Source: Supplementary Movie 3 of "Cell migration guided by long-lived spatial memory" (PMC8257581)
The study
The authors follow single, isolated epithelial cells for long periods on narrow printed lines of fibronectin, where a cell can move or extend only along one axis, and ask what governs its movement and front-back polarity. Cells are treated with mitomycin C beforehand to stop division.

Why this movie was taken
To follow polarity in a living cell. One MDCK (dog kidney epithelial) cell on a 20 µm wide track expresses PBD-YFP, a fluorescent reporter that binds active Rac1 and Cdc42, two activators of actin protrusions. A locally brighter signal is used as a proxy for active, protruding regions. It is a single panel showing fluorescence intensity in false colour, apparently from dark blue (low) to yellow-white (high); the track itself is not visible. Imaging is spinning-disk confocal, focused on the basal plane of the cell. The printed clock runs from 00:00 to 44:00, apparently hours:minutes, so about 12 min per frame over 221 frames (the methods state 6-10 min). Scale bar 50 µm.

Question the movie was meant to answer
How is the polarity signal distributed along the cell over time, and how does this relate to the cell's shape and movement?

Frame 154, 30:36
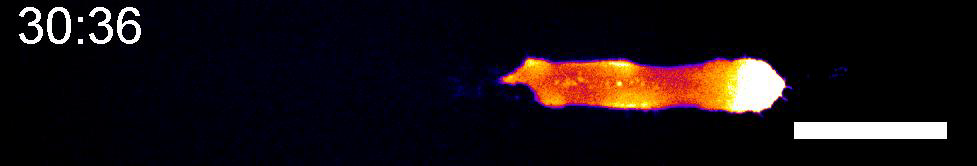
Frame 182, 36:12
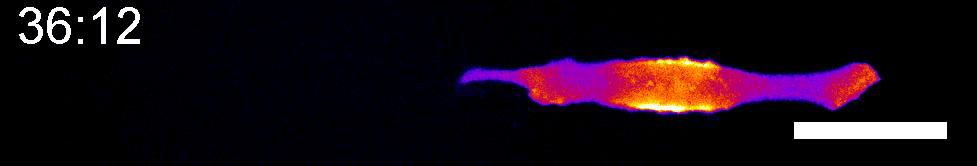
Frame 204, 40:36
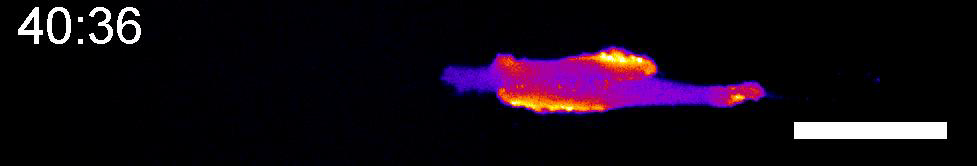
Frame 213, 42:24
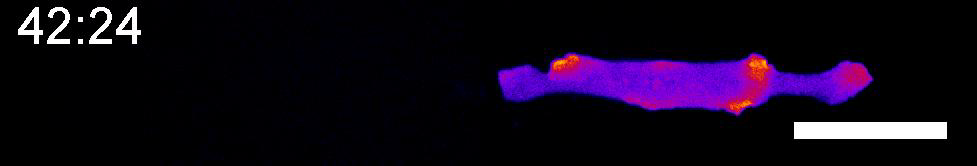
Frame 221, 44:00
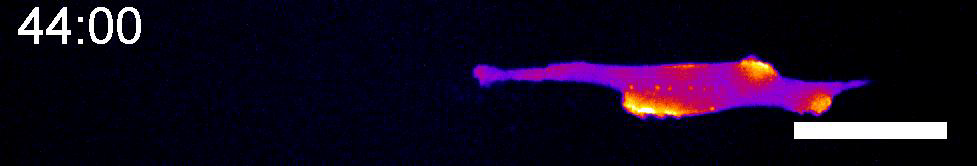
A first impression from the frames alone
PBD-rich lateral lobes, often on diagonally opposite margins, suggest activity circulating around the cell edge. Seen: from about 31:36 ragged, strongly PBD-enriched lobes line the body margins. They often come as a diagonal pair, one margin toward one pole and the other margin toward the opposite pole (32:36, 37:36, 40:36, 44:00). The dominant margin swaps within 12 min between 43:00 and 44:00. The first long stall shows weaker or no such lobes. Inference: a travelling or rotating Rac1/Cdc42 excitation may run around the perimeter once the poles no longer capture the activity, giving a third polarity state beside one front and two fronts. Travelling Rac/actin waves are known in other cells, but a fixed two-end picture does not predict this one. At 12 min sampling, rotation, alternation and independent firing cannot be told apart.

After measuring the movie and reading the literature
Stretched cell's active side usually swaps between images
In one stretched, stalled kidney cell the movement-promoting signal flares along the long sides, and the brighter side swapped in 46 of 62 steps between 12-minute images, with no sign that the signal travels around the cell edge.

What cannot be tested comes first. The movie has no volume or actin marker and one image per 12 min, so the cause, the true period, and how much brightness is ruffle thickness are open. Statistics rest on one cell.

Seen. This cell stretches out and stalls twice. In the first stall (frames 63-125) its flanks are smooth; in the second (159-221) ragged PBD-rich lobes bulge from a wide body between narrow arms. The edge/middle ratio (95th percentile) is 1.78 v 1.24, and 31% v 2% of margin exceeds 1.3; the difference survives brightness matching, though on only 8 early frames. Diagonal pairing exceeds chance (r=-0.33, p=0.005) but dominates 21 of 63 frames, against 32 one-sided. One of four quoted diagonal frames, 189, is one-sided.

The dominant flank swapped in 46 of 62 steps (lag-1 -0.47, p<0.001). The swap holds in both halves, across segmentation choices and in outline alone (-0.37). Flanks are anticorrelated within frames (-0.52).

Against this reading: the first stall flips in 32 of 52 steps, and the difference between stalls is not significant (CI -0.74 to +0.06), so I cannot say alternation is peculiar to the second. Diagonal alternation is significant only late. In a joint regression a site is suppressed by its own past (-0.23) and favoured by the flank across (+0.24), but stall 1 shows the across term too (+0.30), so no special route across the cell is claimed.

Circulation is not supported: no rotation sense, no mode antisymmetry, and steady synthetic rotation was detectable. A half-turn peak (p=0.08) and a pointwise peak near +14 bins lean the other way but do not survive the shift search. Simulated reversing or half-turn motion does not match the coefficients. Faster waves are unresolved. Poles stay bright, with no significant pole-lobe trade-off (pooled p=0.08).

A second cell, in movie 4, makes lateral lobes when stretched; its side contrast flips in 7 of 9 steps, but only 3 steps are clear, all flips. Suggestive.

The paper shows PBD only along the track (Fig. 3 has none). Nearest opened work is alternating pseudopods in Dictyostelium; what remains new is flank alternation in one line-confined MDCK cell. Mechanisms such as refractoriness, competition or tension are inference.

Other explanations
1. Activity circulating round the edge (the reader's inference). For: diagonal pairs; lag-1 contour cross-correlation has its maximum near half a turn (-57 of 120, 0.085, p=0.08) and a secondary peak near +14 bins (about 0.07) above the pointwise 97.5% shuffle envelope. Against: the maximum and the asymmetry (p=0.16) are not significant after searching all shifts, while synthetic steady rotation added to shuffled frames was detected at 0.3 sd (p=0.02; recovered shift inexact, 9 v 23 bins set). Mode antisymmetry p=0.29-0.76; clockwise v anticlockwise p=0.52. Simulated reversing quarter-turns (along +0.18, diagonal -0.20) and half-turns (diagonal +0.22, across 0) do not give the observed coefficients (along and diagonal +0.06, across +0.24) (one simple simulation each). Faster waves are unresolved. About 10%.

2. Independent random firing of sites. Against in stall 2: margin anticorrelation and negative self-term. For: alternation not shown to differ from stall 1. About 13%.

3. Ruffle thickness or lateral sway without Rac/Cdc42 enrichment. For: side PBD v side bulge r=0.73, no ratio image. Against: basal-plane focus with autofocus and ratios to about 1.8-2.1. About 17% as whole cause; likely contributor.

4. Saturation hiding lobes in stall 1. Against: difference persists at matched level, on only 8 stall-1 frames.

5. Lobes appear because poles no longer capture activity. Not supported: pole v same-end lobes r=-0.17, -0.11 (n.s.); pooled r=-0.22, p=0.08, in the predicted direction but not significant.

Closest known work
Nearest opened: PMC2668753 (passages). Dictyostelium split pseudopods alternate right/left about 3 to 1 over repeats, with negative lag-1 autocorrelation. Same: antipersistent side order and the statistic used. Different: front splitting every ~15 s in a moving amoeba.

PMC7380942 (passages): Rac1/RhoA oscillations drive protrusion-retraction at the front, waves reach the rear. Same: oscillating Rac at edges. Different: front-rear axis.

PMC6413885 (passages): excitable cortical waves with refractory zones organise protrusions. Different: amoeboid cells, waves resolved in time.

Abstract only: PMC4728132 (polarity-site competition, yeast), PMC4766498 (Rac1/Cdc42/RhoA at fibroblast edges), PMC5436877 (lamellipod competition model, melanoma cells).

Left as new: the same kind of side alternation, with a PBD reporter, on the flanks of one stalled, line-confined MDCK cell. Ten searches of open-licence titles and abstracts found no such report; that is a limited search.

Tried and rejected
Perimeter rotation: contour unrolling with synthetic control, mode antisymmetry, rotation sense, simulated reversing and half-turn steps. 'Activity passes straight across' as a special feature of stall 2: withdrawn, since stall 1 has the same across term. 'Absent in stall 1' for alternation: withdrawn, difference CI includes 0. Pole-lobe trade-off: not significant (replacing a run with NaNs). Parity, duplicates, threshold, band depth, saturation checked.

